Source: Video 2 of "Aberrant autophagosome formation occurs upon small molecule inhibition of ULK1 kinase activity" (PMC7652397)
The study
The authors treat mouse embryonic fibroblasts (MEFs) with selective ULK1 inhibitors and examine what the kinase activity of ULK1 does in autophagy, the engulfment of cell contents into autophagosomes for delivery to lysosomes.

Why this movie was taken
It is the inhibitor-treated counterpart of a control movie (Video 1). Cells are starved of amino acids in EBSS, which induces autophagy, with the ULK1 inhibitor MRT68921 (1 µM in the legend, 2 µM in the methods). According to the methods, they are ULK1/2 double-knockout MEFs re-expressing Flag-ULK1. Three stacked panels show the same field: top, mCherry-DFCP1 (red), marking omegasomes, the platforms on which autophagosomes form, and also known to sit on Golgi-derived membranes; middle, GFP-LC3 (green), marking forming and formed autophagosomes; bottom, merge. Wide-field imaging, one frame per minute for about 1 h; clock at bottom right, about 0 to 59 min. No scale bar is evident. The treatment is not printed in the frames; it comes from the caption and file name.

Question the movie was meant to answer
With ULK1 inhibited during starvation, do DFCP1 and LC3 form puncta, and how do any puncta compare over time in number, size, movement and overlap of the two markers?

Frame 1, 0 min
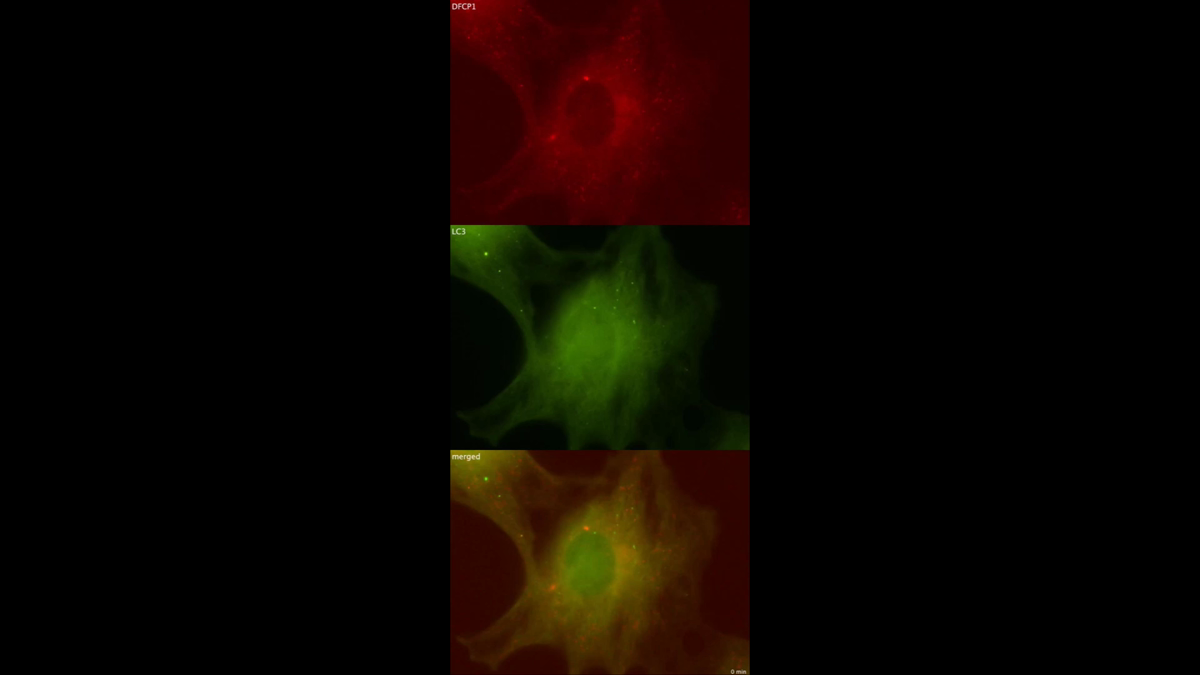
These fibroblasts are at or near the start of amino-acid starvation, with most of their LC3 still unconjugated. GFP-LC3 is spread through the cytoplasm and nucleus, and only a few small puncta stand out, scattered near the nucleus of the central cell and in the neighbouring cell, which holds the brightest one.

In fed cells, mTORC1 restrains the ULK1 complex. Starvation lifts that restraint, and ULK1 then promotes PI3P production by the VPS34 complex on ER-associated membrane. DFCP1 binds this PI3P and marks the omegasome; LC3 is lipidated onto the phagophore growing there, normally giving DFCP1 and LC3 spots that coincide before the finished autophagosome leaves. MRT68921 blocks ULK1's catalytic activity, so the movie tests which of these steps need it.

mCherry-DFCP1 is excluded from the nucleus and shows a cytoplasmic haze, many fine specks and two brighter spots, one at the nuclear edge and one farther out. Most of these lack an obvious LC3 partner in the merge, so they are not clearly active omegasomes; some are probably Golgi-derived membrane. The few LC3 puncta could be basal autophagosomes, early starvation responses or aggregates. One frame cannot separate these, or show an inhibitor effect; what matters is whether paired spots appear, grow and resolve.

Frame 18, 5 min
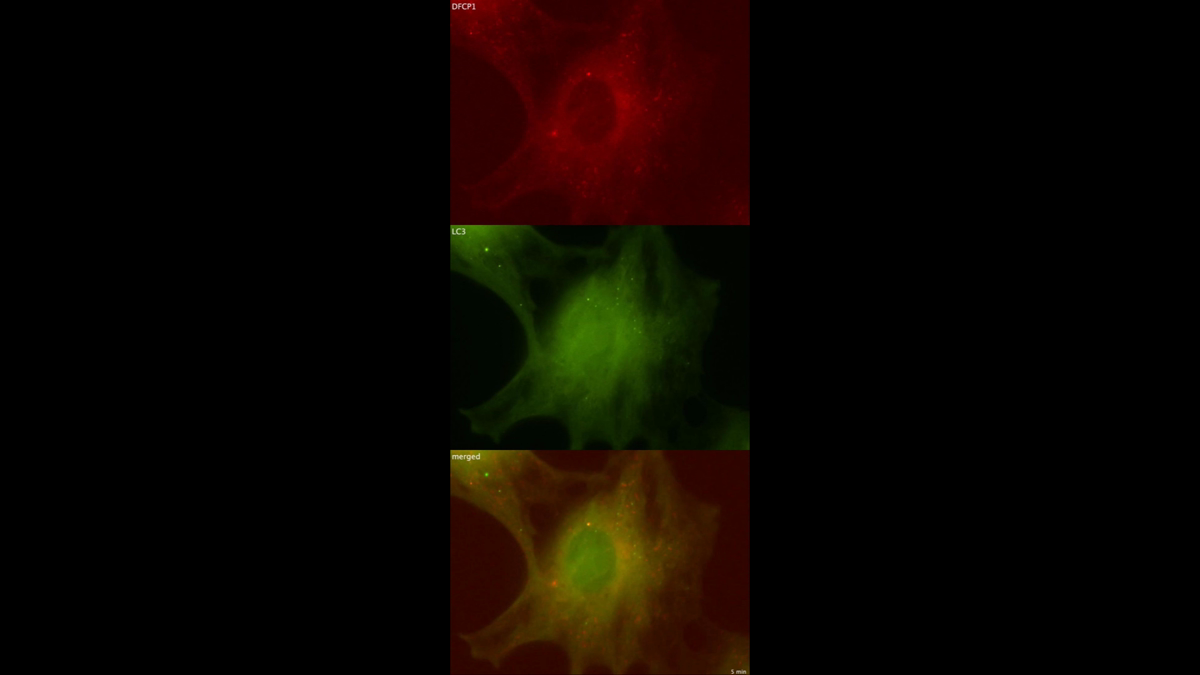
LC3 is now gathering at one DFCP1-positive site, so an early autophagosome may be starting to form despite the inhibitor. At the nuclear edge of the central cell, where DFCP1 had no clear LC3 partner at 0 min, a faint LC3 punctum appears by about 2 min and is distinct by 5 min, coinciding with the DFCP1 spot. DFCP1 was there first, the order expected if LC3 is lipidated onto a phagophore growing from an omegasome. The DFCP1 spot has meanwhile become smaller and rounder. Wide-field overlap could still be two structures at different depths, so its fate matters.

A few other small LC3 puncta are now clearer above and beside the nucleus, but most LC3 remains diffuse. The other bright DFCP1 spot still lacks obvious LC3. In the neighbouring cell, the brightest LC3 punctum persists with little movement, without a clear DFCP1 partner; it is probably a pre-existing structure or aggregate.

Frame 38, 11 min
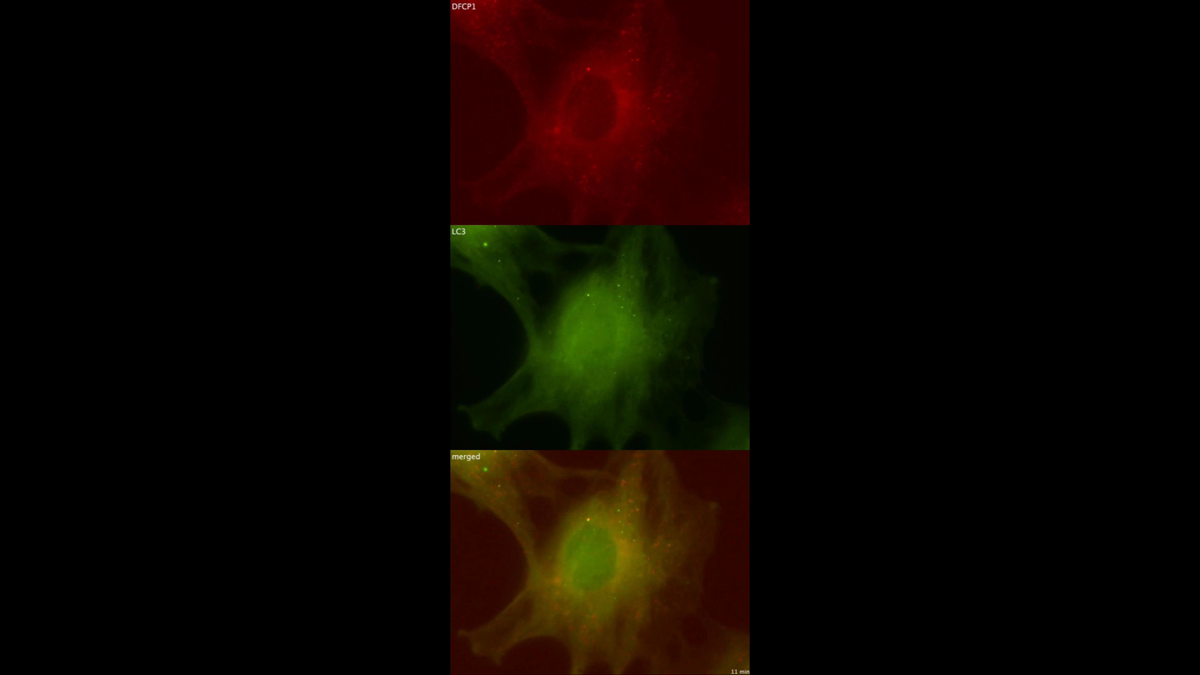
The LC3-positive site at the central cell's nuclear edge is holding together and gaining a little LC3 relative to DFCP1. The LC3 punctum is slightly stronger than at 5 min, while its DFCP1 partner remains a small, nearly constant spot and has not opened into a ring. This fits continued LC3 lipidation on a phagophore. In starved U2OS cells, omegasomes last about 5.5 minutes on average, mostly between 3 and 7.5 (PMC10329651). This pair has already lasted about nine minutes, so slow or stalled maturation is possible, though cell type and imaging differ and one site cannot settle it.

The second bright DFCP1 spot behaved differently: it lost about half its contrast between 5 and 8 min and persists as a dimmer, broader spot without obvious LC3. It is probably Golgi-derived membrane or an unproductive PI3P site; a focus shift could explain the dimming, so its fate is open.

The remaining small LC3 puncta beside the nucleus have not clearly multiplied, and the neighbour's bright LC3 punctum persists with little movement. Starvation has therefore produced no visible wave of new paired sites so far.

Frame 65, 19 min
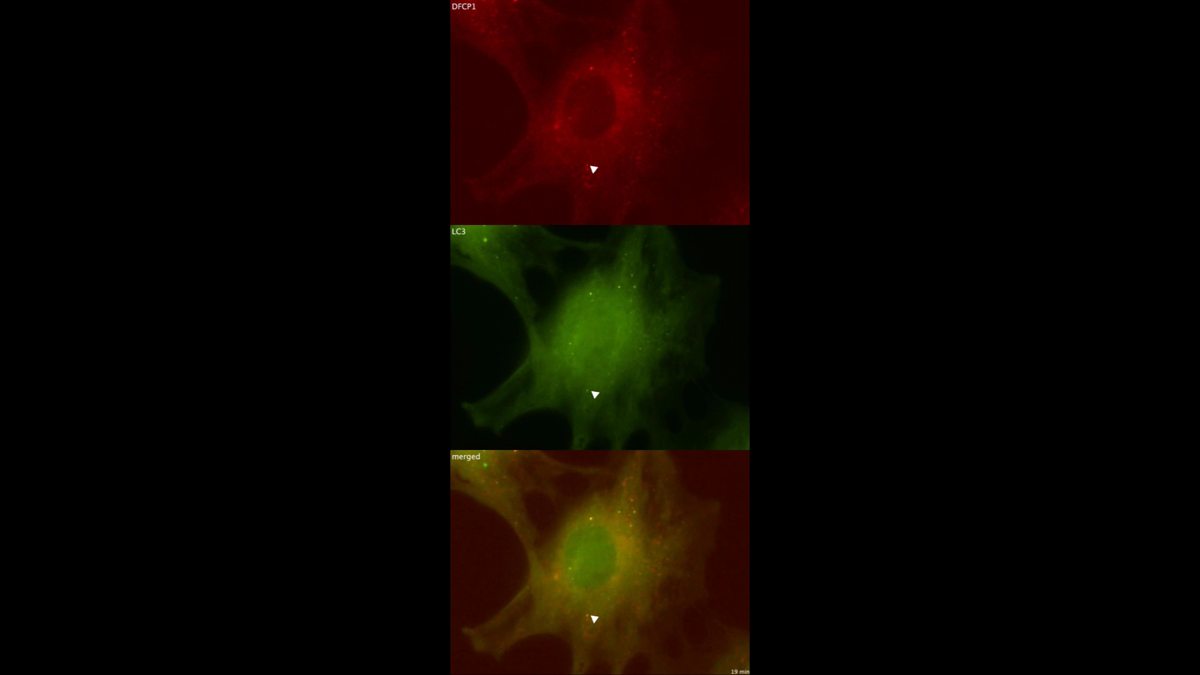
The central cell is still starting LC3-positive sites under inhibitor, but the first one is not finishing. Beyond the lower side of the nucleus, at the site the authors mark from 14 min, a faint LC3 punctum emerges by about 16 min next to small DFCP1 specks and is still there at 19 min. In the row of puncta beside the nucleus, another DFCP1 spot appears at about 18 min with weak LC3 at the same place. Both look like phagophores beginning on omegasomes, though LC3 is barely above background and the overlap is uncertain.

The nuclear-edge pair has now lasted about 17 min. Its LC3 remains compact and its DFCP1 has stayed close to its 11-min level without disappearing or forming a ring. That weighs toward slow or stalled maturation over normal turnover, possibly because phagophore expansion needs ULK1 activity; residual kinase activity could explain initiation.

A few more small LC3 puncta have appeared beside the nucleus, some near DFCP1 spots without clearly coinciding. This is a modest rise, with most LC3 still diffuse.

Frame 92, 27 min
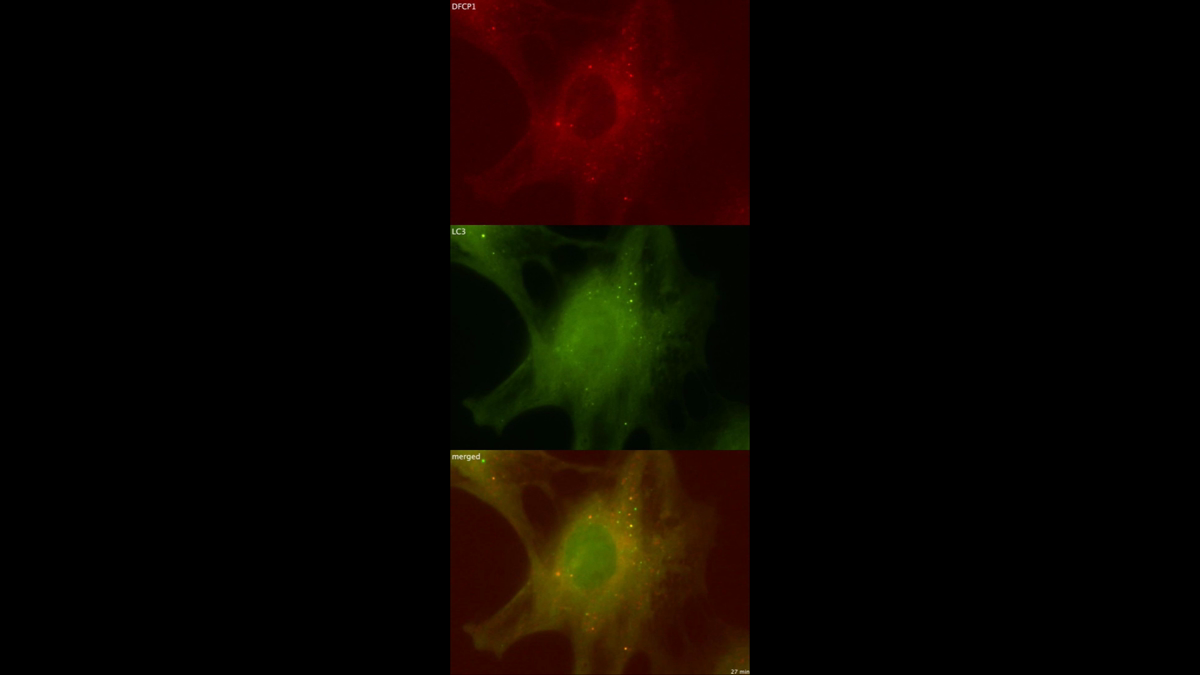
The inhibited cells are now starting several DFCP1–LC3 sites, so initiation is continuing despite MRT68921. In the row beside the central nucleus, the DFCP1 spot that appeared at about 18 min peaks at 24 min; LC3 follows a minute or two behind and is near its full strength by 26 min. Near the cell's lower margin, another DFCP1 spot appears by about 22–23 min with faint LC3 that strengthens from 26 min, and a spot in the neighbouring cell gains both markers over the same minutes. The first sequence again fits LC3 lipidation on a PI3P-rich omegasome. Residual ULK1 activity, proposed earlier for MRT68921-treated MEFs (PMC4416842), or a kinase-independent input could permit this.

The old nuclear-edge site loses about half its LC3 between 21 and 26 min while its DFCP1 stays level. The LC3 structure may have left a lingering omegasome, or the phagophore may have failed. The second bright DFCP1 spot has recovered its brightness by 24 min and now carries faint, blurred LC3, so it is probably a larger membrane body or a cluster of sites. At the marked site both markers are slightly clearer but weak. All sites stay punctate without visible rings, so formation is evident but successful expansion and completion are not.

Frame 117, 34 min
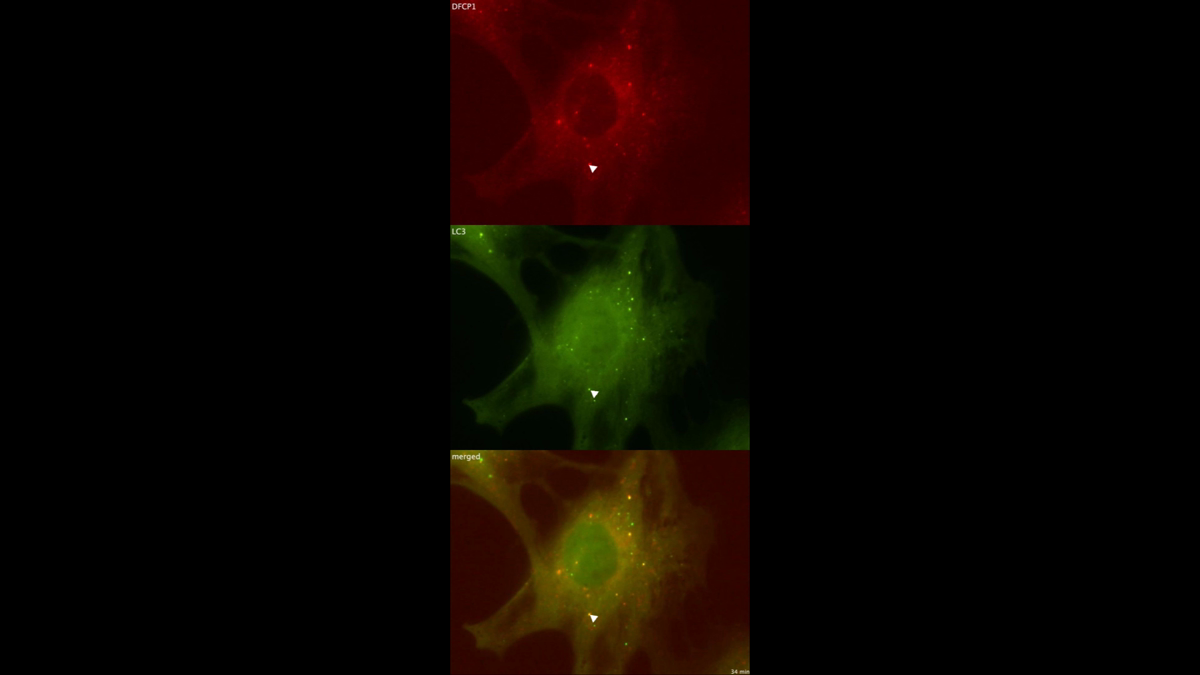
The inhibited fibroblasts now show the full omegasome order: DFCP1 arrives, LC3 joins, and DFCP1 then leaves. The row site that began at about 18 min loses its DFCP1 by 31–32 min, the lower-margin site by about 33 min, and a smaller site at the nuclear edge also by about 33 min, all keeping their LC3. In the neighbouring cell, LC3 rises from about 26 min while DFCP1 is still climbing to its peak at 30 min, and DFCP1 is nearly gone by 34 min. A complete stall after initiation therefore looks less likely. DFCP1 stays above half its peak for about 8–10 minutes at these sites, longer than the 5.5-minute mean omegasome lifetime in starved U2OS cells (PMC10329651), so release may be slow. The handovers fit PI3P loss as a phagophore closes or detaches, but LC3 persistence does not prove closure: in other MRT68921-treated MEFs most LC3 structures kept the phagophore proteins ULK1 and ATG5 and showed no flux (PMC4416842).

Initiation continues too. At the far end of the row, a DFCP1 spot gains strong LC3 from about 30 min, and another pair appears farther down by 32 min. LC3 also strengthens modestly at the marked site. The old nuclear-edge DFCP1 spot persists with little LC3, probably an unproductive site or Golgi-derived membrane.

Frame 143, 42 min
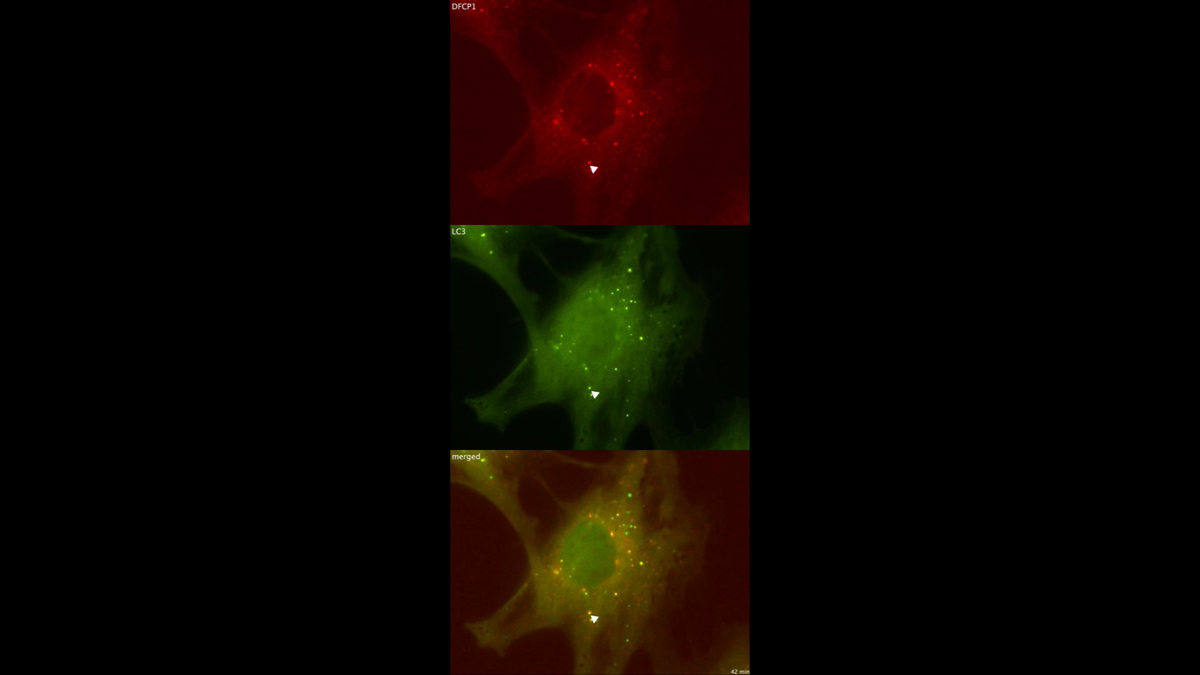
The central cell keeps repeating the omegasome cycle. In the row beside the nucleus, the two pairs that gained LC3 around 30–32 min lose their DFCP1, the lower one by about 36 min and the far-end one by about 39–40 min, and both keep bright LC3. A third site, farther out, gains DFCP1 until 38 min, then dims in DFCP1 while its LC3 strengthens. PI3P is probably being cleared at these sites despite the inhibitor. The time above half-peak DFCP1 varies, from about three minutes to eleven; closure and delivery remain unseen.

New sites are also starting: DFCP1 brightens at the nuclear edge facing the row, with weaker LC3, and new pairs appear near the row and below the nucleus. In the neighbouring cell, a DFCP1 spot grows directly beside the old bright LC3 punctum from about 33 min. LC3 puncta are therefore more numerous, though still small and without visible rings.

Two places are slower exceptions. At the marked site both markers are stronger and still paired at 42 min, suggesting prolonged growth or repeated initiation. The large second DFCP1 spot gains LC3 until about 40 min, and then both markers begin to dim together, which fits a focus change or a dispersing cluster better than omegasome release.

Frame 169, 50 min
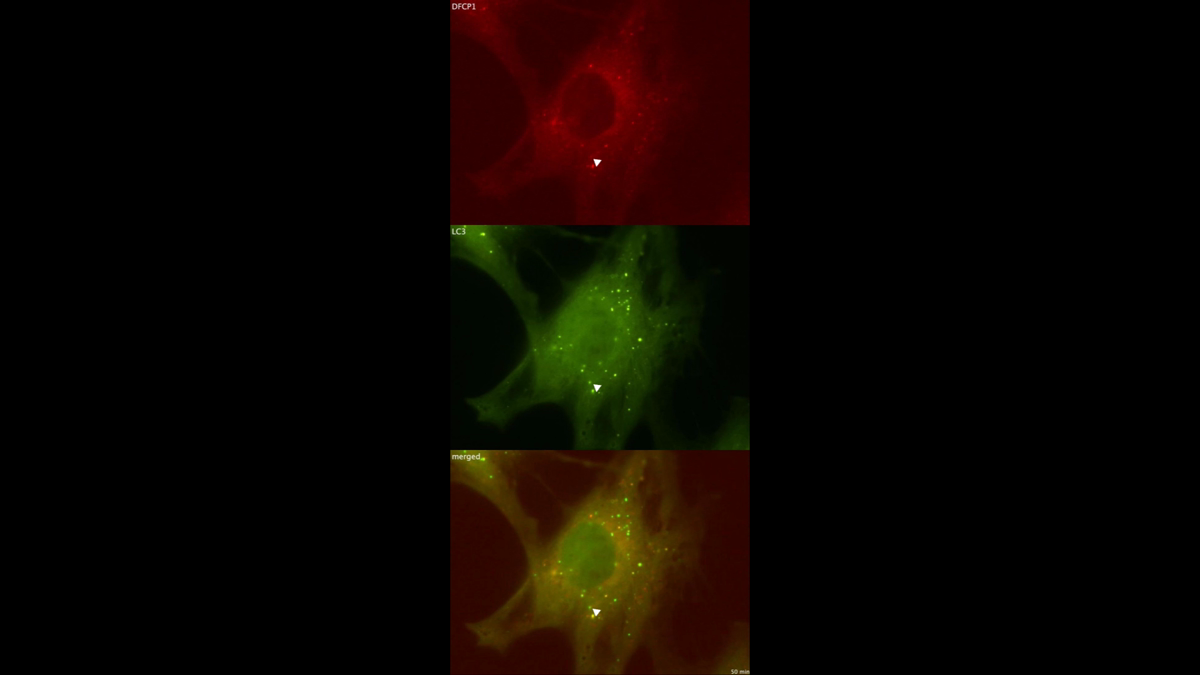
The central cell is now finishing the omegasome phase at many sites. DFCP1 spots thin out along the row beside the nucleus, especially from about 46 min: the row's brightest spot, strong at 44–46 min, is gone by 48 min. LC3 puncta there persist and sit closer together. At the nuclear edge facing the row, the bright DFCP1 spot seen at 42 min fades by 48 min as its LC3 partner strengthens, another handover within minutes. PI3P is probably being cleared as phagophores mature, though a small focus change could add to the DFCP1 loss; the old nuclear-edge DFCP1 spot stays nearly level, so bleaching is not the main cause.

The marked site proves to be at least two neighbouring DFCP1–LC3 pairs. The one nearer the nucleus, which carried weak LC3 from about 16–20 min, loses most of its DFCP1 by about 45 min but keeps LC3, while its outer neighbour, visible by 43 min, retains both markers. The inner pair therefore did grow slowly, and a second site then started close by.

The persistent, still small LC3 puncta show accumulation; whether they are closed or reach lysosomes remains unknown.

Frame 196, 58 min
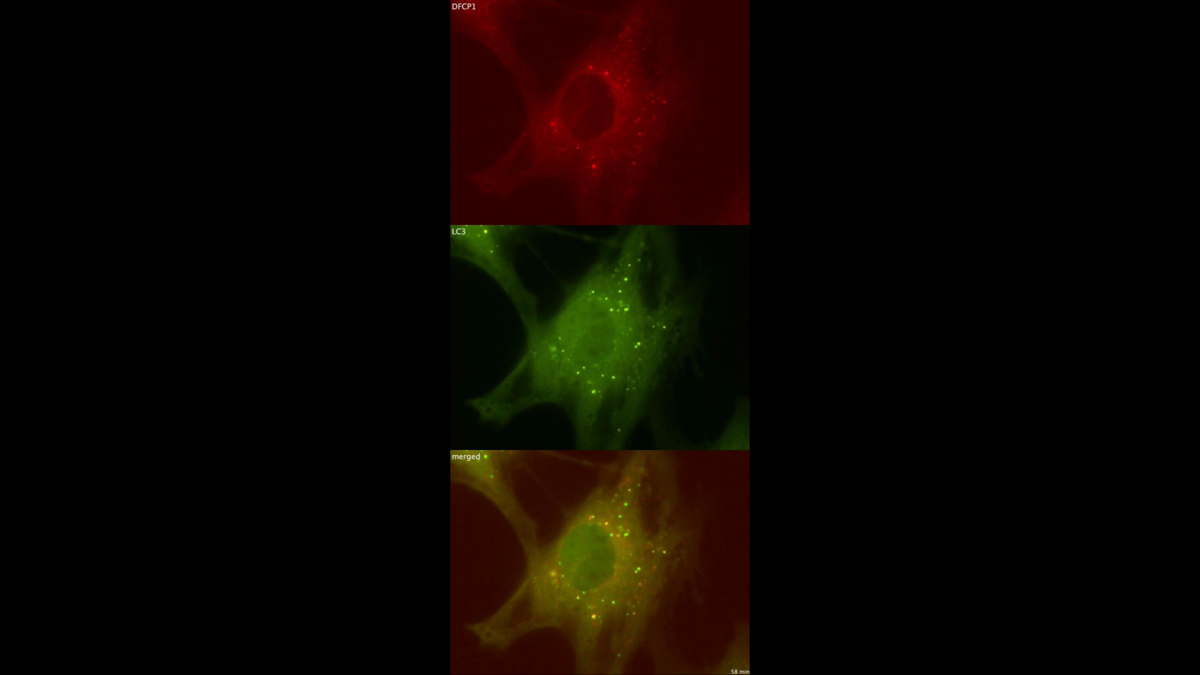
The central cell is still starting omegasomes near the end of the hour, so the thinning of DFCP1 spots around 50 min was not the end of initiation. Along the nuclear edge away from the marked site, a DFCP1 spot rises from about 52 min at a place that already held faint LC3, and that LC3 roughly doubles by 58 min. Beside it, the old nuclear-edge DFCP1 spot, little changed, is met by an existing LC3 punctum that drifts against it, so this pairing reflects movement and not clear recruitment. Farther toward the periphery, DFCP1 spots strengthen by 58 min with LC3 partners, one of them an existing punctum. In the neighbouring cell, DFCP1 rises beside the old bright LC3 punctum a second time, peaking near 54 min, and is largely gone by 58 min.

The LC3 punctum left by the lower-margin handover, slow-moving until about 52 min, travels about a quarter of a nuclear length toward the cell centre within four minutes. This fits transport of a detached structure along microtubules, probably by dynein, although faint puncta on its path make the identity less than certain.

At the marked site, the outer pair strengthens in both markers. Its nuclear-side neighbour loses about half its LC3 by 55 min but remains as a weak punctum, so lysosomal quenching is not shown. Most LC3 puncta in the row persist, still small. MRT68921 has therefore not abolished initiation or DFCP1 release here.

